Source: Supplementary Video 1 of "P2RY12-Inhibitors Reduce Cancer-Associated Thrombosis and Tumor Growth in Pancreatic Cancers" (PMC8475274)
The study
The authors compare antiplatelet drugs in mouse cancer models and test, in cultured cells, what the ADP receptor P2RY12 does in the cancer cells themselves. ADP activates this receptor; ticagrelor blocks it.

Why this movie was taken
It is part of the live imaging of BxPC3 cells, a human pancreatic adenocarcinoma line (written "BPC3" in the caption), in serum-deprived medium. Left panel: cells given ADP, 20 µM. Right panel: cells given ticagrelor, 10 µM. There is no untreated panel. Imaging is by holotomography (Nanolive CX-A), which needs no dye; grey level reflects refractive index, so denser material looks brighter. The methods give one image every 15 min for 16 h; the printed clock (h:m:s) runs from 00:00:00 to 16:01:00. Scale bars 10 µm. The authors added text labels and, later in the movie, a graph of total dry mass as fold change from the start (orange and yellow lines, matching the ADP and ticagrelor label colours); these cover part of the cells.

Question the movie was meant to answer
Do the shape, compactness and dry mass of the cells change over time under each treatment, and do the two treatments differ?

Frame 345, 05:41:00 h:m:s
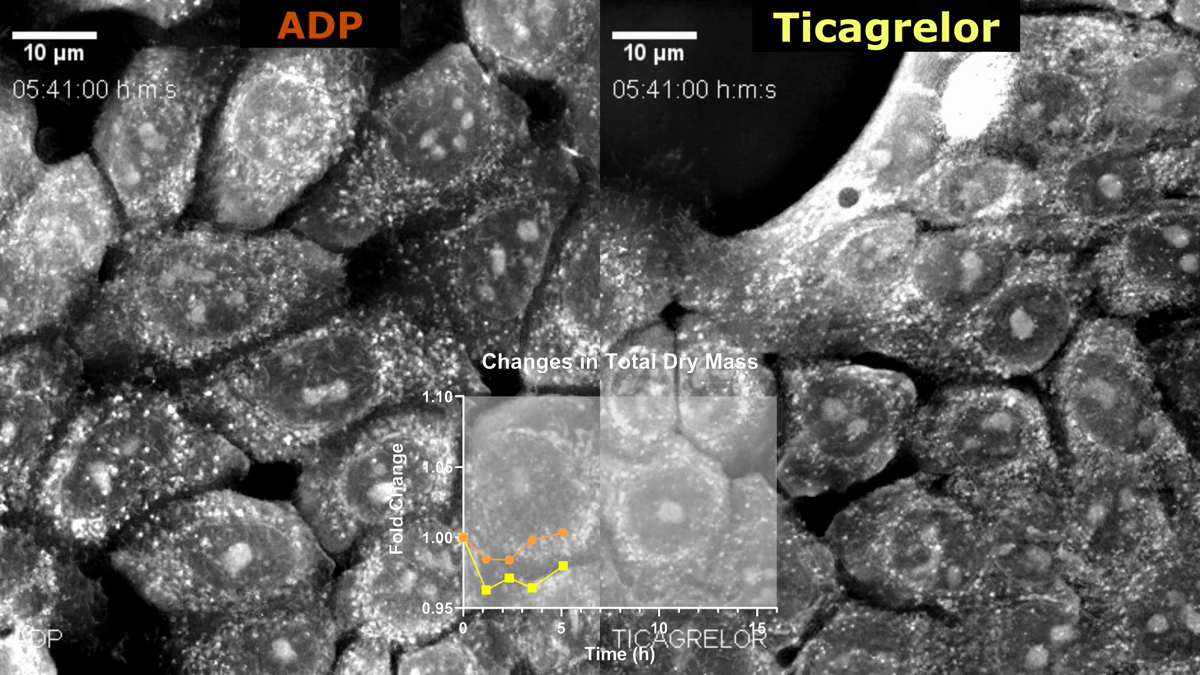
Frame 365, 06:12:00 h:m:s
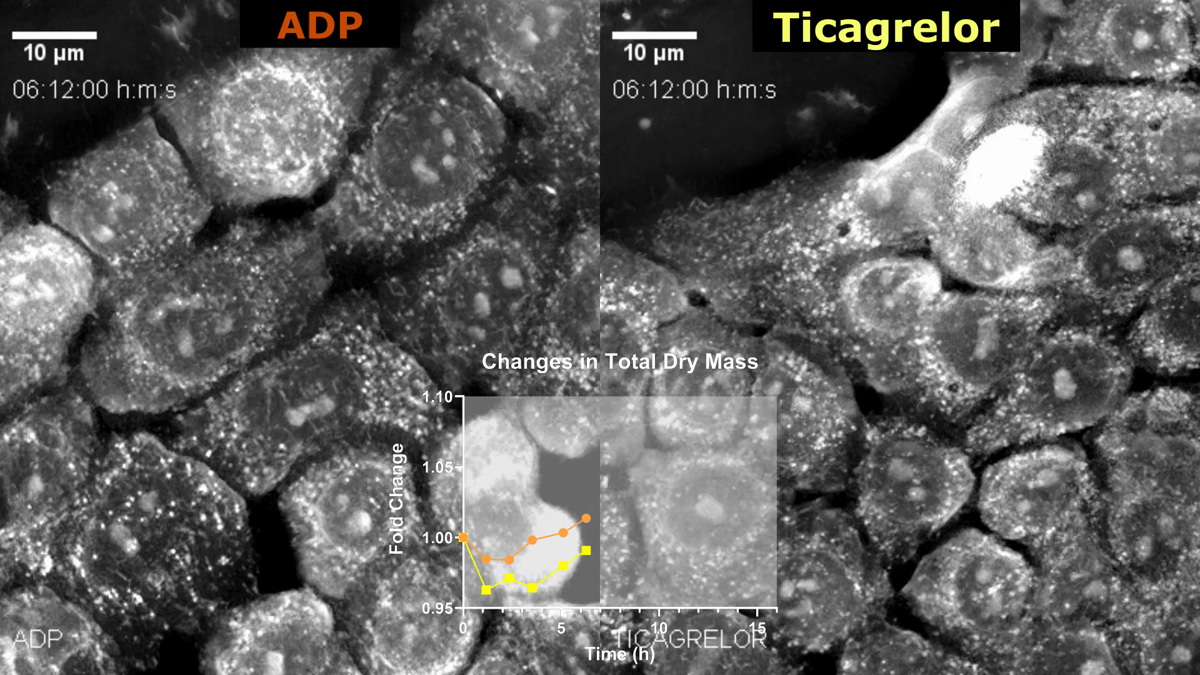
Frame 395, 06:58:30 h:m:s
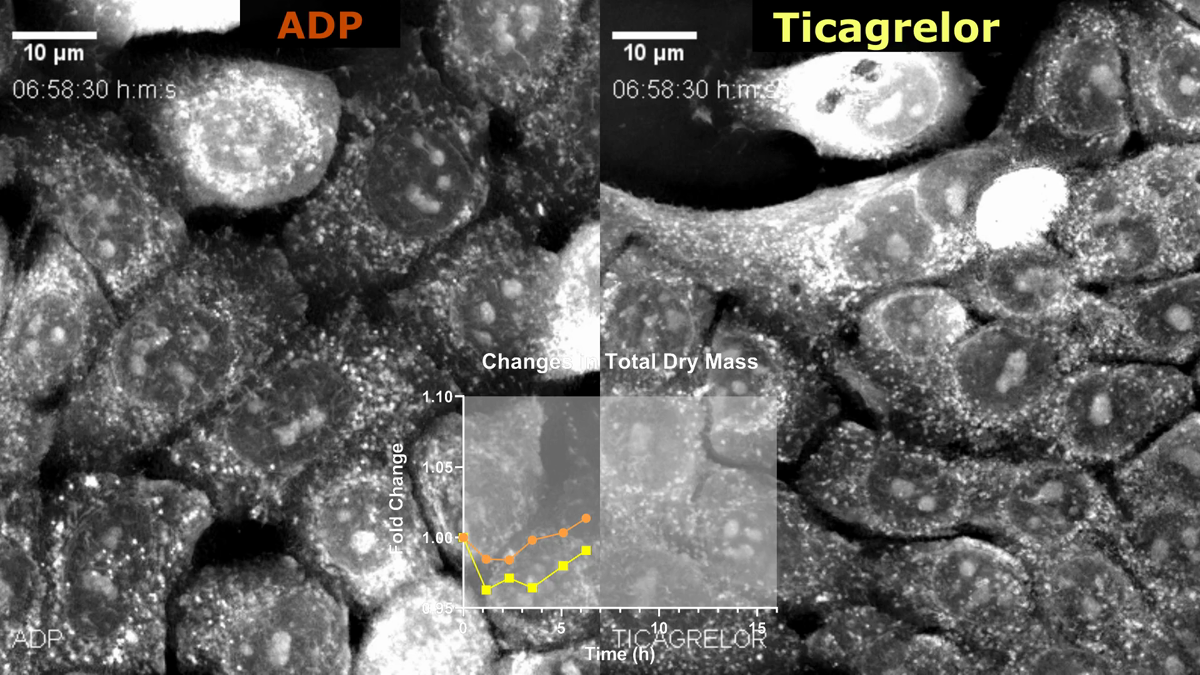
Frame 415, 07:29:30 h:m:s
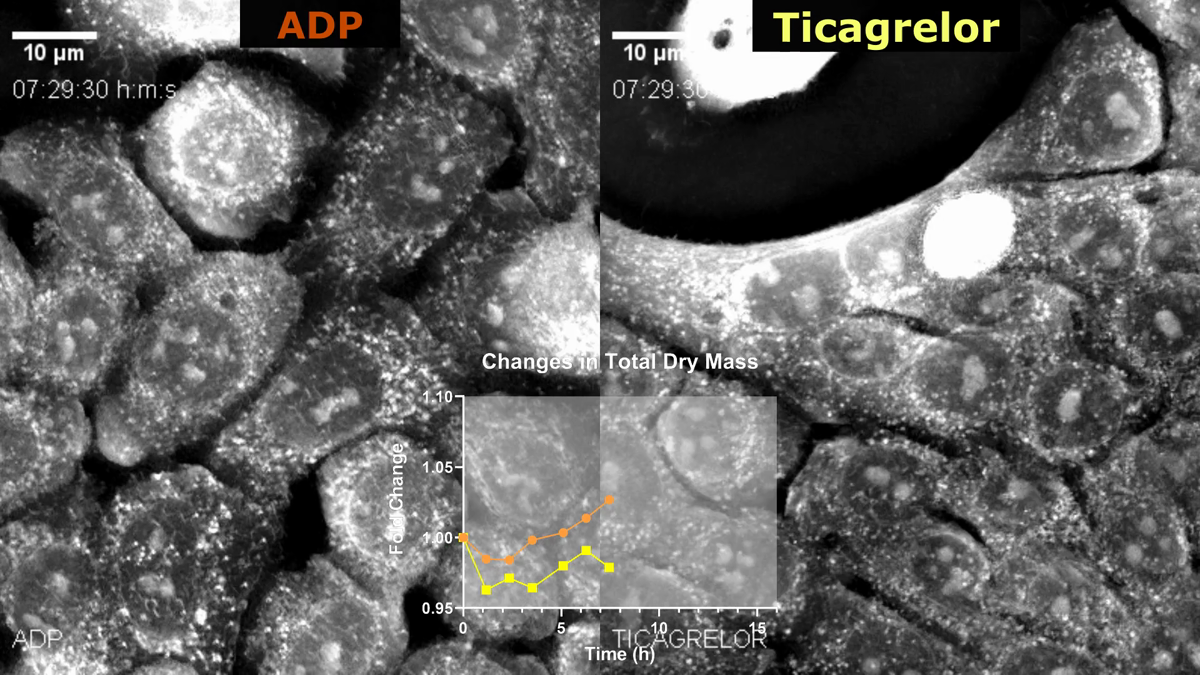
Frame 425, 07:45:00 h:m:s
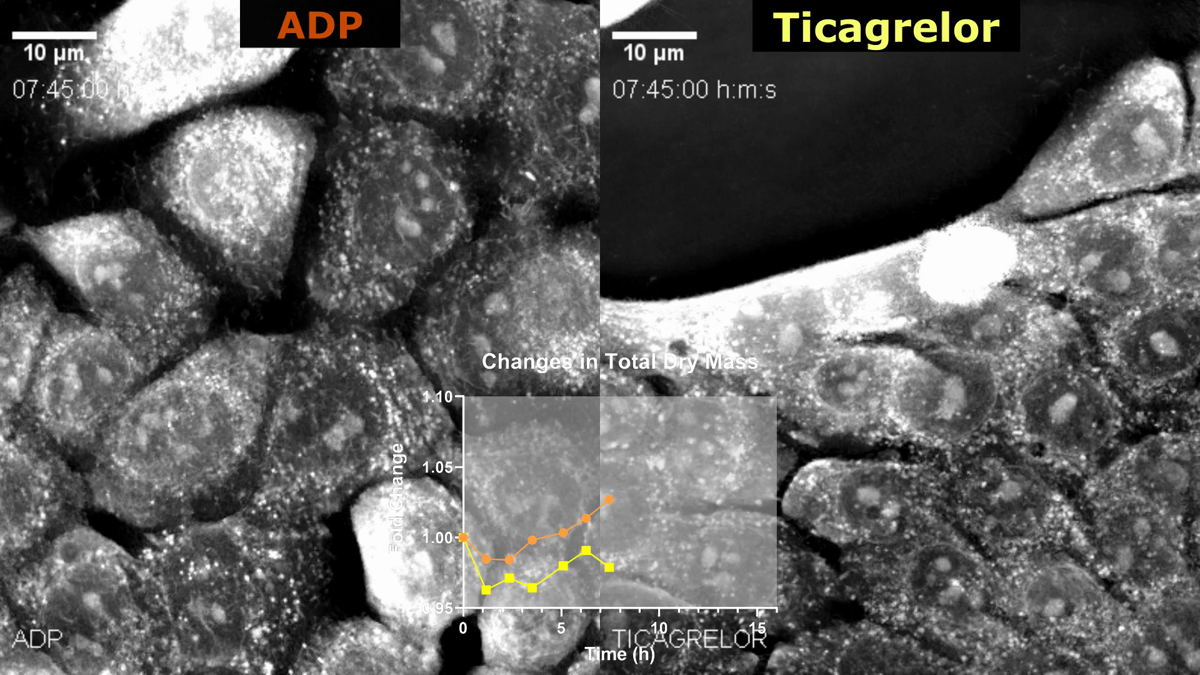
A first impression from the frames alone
Possible cell-in-cell structure: a dense body presses on a bent nucleus in an apparently binucleate border cell, and both then collapse together. Seen: from about 6:27 to 7:29 the dense body sits tightly against the nearer of two apposed nuclei. That nucleus looks wedge- or crescent-shaped while the farther one is round. The body moves with the border cell for about 5 h without cleaving. It stays about 9-11 µm across, turns blocky, then narrows at 11:53 inside or against the doming cell before both become one saturated mass. Known: in entosis and similar events the host nucleus is pushed into a crescent, the inner cell is round and condensed, and hosts often become multinucleate. Inference: the body may be an engulfed, dying cell. In entosis the inner cell usually dies, so apparent loss of the host as well would be unusual. A dead cell lying on top of the border cell, or two border cells with one nucleus each, also fits, because a bright line separates the nuclei.

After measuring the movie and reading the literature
Dense body beside two nuclei: engulfment cannot be decided
One very dense round body in the ticagrelor panel stays for about 6.5 hours beside two nuclei at the edge of a gap, and one of them looks crescent-shaped for about 45 minutes, but without depth information the movie cannot tell a swallowed cell from a dead cell wedged against or lying on its neighbours.

The question is whether one very dense body at the edge of the ticagrelor field is a swallowed cell. The tests that would decide it, depth sections and a membrane marker, cannot be run on this movie, so my answer is that it cannot be told.

The body is real and unusual here. It is distinct from 05:25 to 11:53, about 6.5 h. A tracker holds it for 27 time points, the last two after the collapse, while no other saturated object in either half lasts more than 5. It measures about 11-12 by 7-9 µm early and 10.6 by 5.7 µm at the end. The nearer of two paired nuclei looks crescent-like at 4 consecutive time points.

The evidence on engulfment is mixed. Against it, the distance from nucleolus to body doubles from 6.2 to 12.5 µm, no vacuole can be told from a dark ring that is also present away from the nucleus at 405, and bare medium comes within 0.5-0.9 µm of the body at 4 of 23 time points. In 3 of 4 frames a fitted nucleus continues under the body, so it may be hidden rather than bent. For it, the fourth frame favours real flattening, and the body travels with the border cell throughout.

I first argued that the body keeps to cell boundaries. My own control went against this: a gap or medium lies within 1.7 µm at 10 of 23 time points, fewer than the 16 or so expected for the same outline placed at random, though more often than for a neighbouring nucleus (2 of 10). I dropped that argument and raised cell-in-cell from 20 to 30%. A dense cell or corpse wedged between or lying on border cells remains my best account at about 55%. One example in the ADP half shows a dense cell apparently overlapping its neighbour before the two separate.

The joint collapse is not established either. The body is distinct at 585; at the next time point there is a saturated mass and a separate lump, and a smaller dense object persists outside the mass.

The movie labels this place 'Apoptosis', but the text read and Figure 4C report only population means, with changes called not significant. If it were entosis, it would be familiar: adherent BxPC3 cells do it spontaneously, at about 4% in controls, and death of both cells is a listed fate. One event, with no untreated panel, says nothing about ticagrelor.

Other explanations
1. Cell-in-cell (entosis or uptake of a corpse), about 30%, raised after the random-placement test. For: crescent-like nucleus at 4 time points, flat-nucleus fit at 385, co-travel, gaps fewer than chance, and a cell line that does this spontaneously while adherent (PMC7563411, PMC12524069). Against: no resolved vacuole, separation from the nucleus, thin or absent cover at 425-465.
2. Partial wrapping that never closes, about 10%: fits few gaps plus closeness to medium on one side.
3. Mitotic cell, under 5%: no cleavage in 6.5 h; dense rounded ADP cells change within 5 time points.
4. Artefact for the body itself, under 2%; the ring and fringes that blur the nuclear margin probably are artefact.
Binucleate cell or two cells: cannot tell, since a bright line without a gap fits both.

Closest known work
Nearest: PMC7563411 (opened in passages). BxPC3 cells show spontaneous entosis in adherent culture, judged by one cell inside another, a stretched host with crescent nucleus, and a vacuole; listed fates include death of inner, outer, both or neither. Same: cell line, adherent state, crescent nucleus. Differs: enclosure and vacuole are shown there, not here. Left as new: at most a label-free time-lapse of such a pair ending in death, if enclosure were proved.
PMC12524069 (opened in passages): entotic index 4.0 ± 1.4% in control BxPC3.
PMC7016832 (opened in passages): ticagrelor raises caspase 3/7 in pancreatic cancer cells; bears on death only.
PMC5505699 and PMC7452867: abstracts only. Two searches gave no entosis-by-holotomography paper among the listed hits.

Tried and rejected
Boundary contact as evidence for an outside body: rejected, 10 of 23 against about 16 of 23 by random placement. Ellipse and circle fits: hand-marked and inconsistent (385 against the other three), not decisive. Ring profile as a vacuole test: a dark ring also occurs away from the nucleus. Origin before 335: off-field or under the label. Fate after 585: saturation, overlaid graph and 15.5 min sampling prevent it. 445 and 565 left out of the gap counts because the mask merges with neighbours. Treatment comparison: one event and no untreated panel, so no test; the tracker difference (27 against 5 time points) rests on one body.

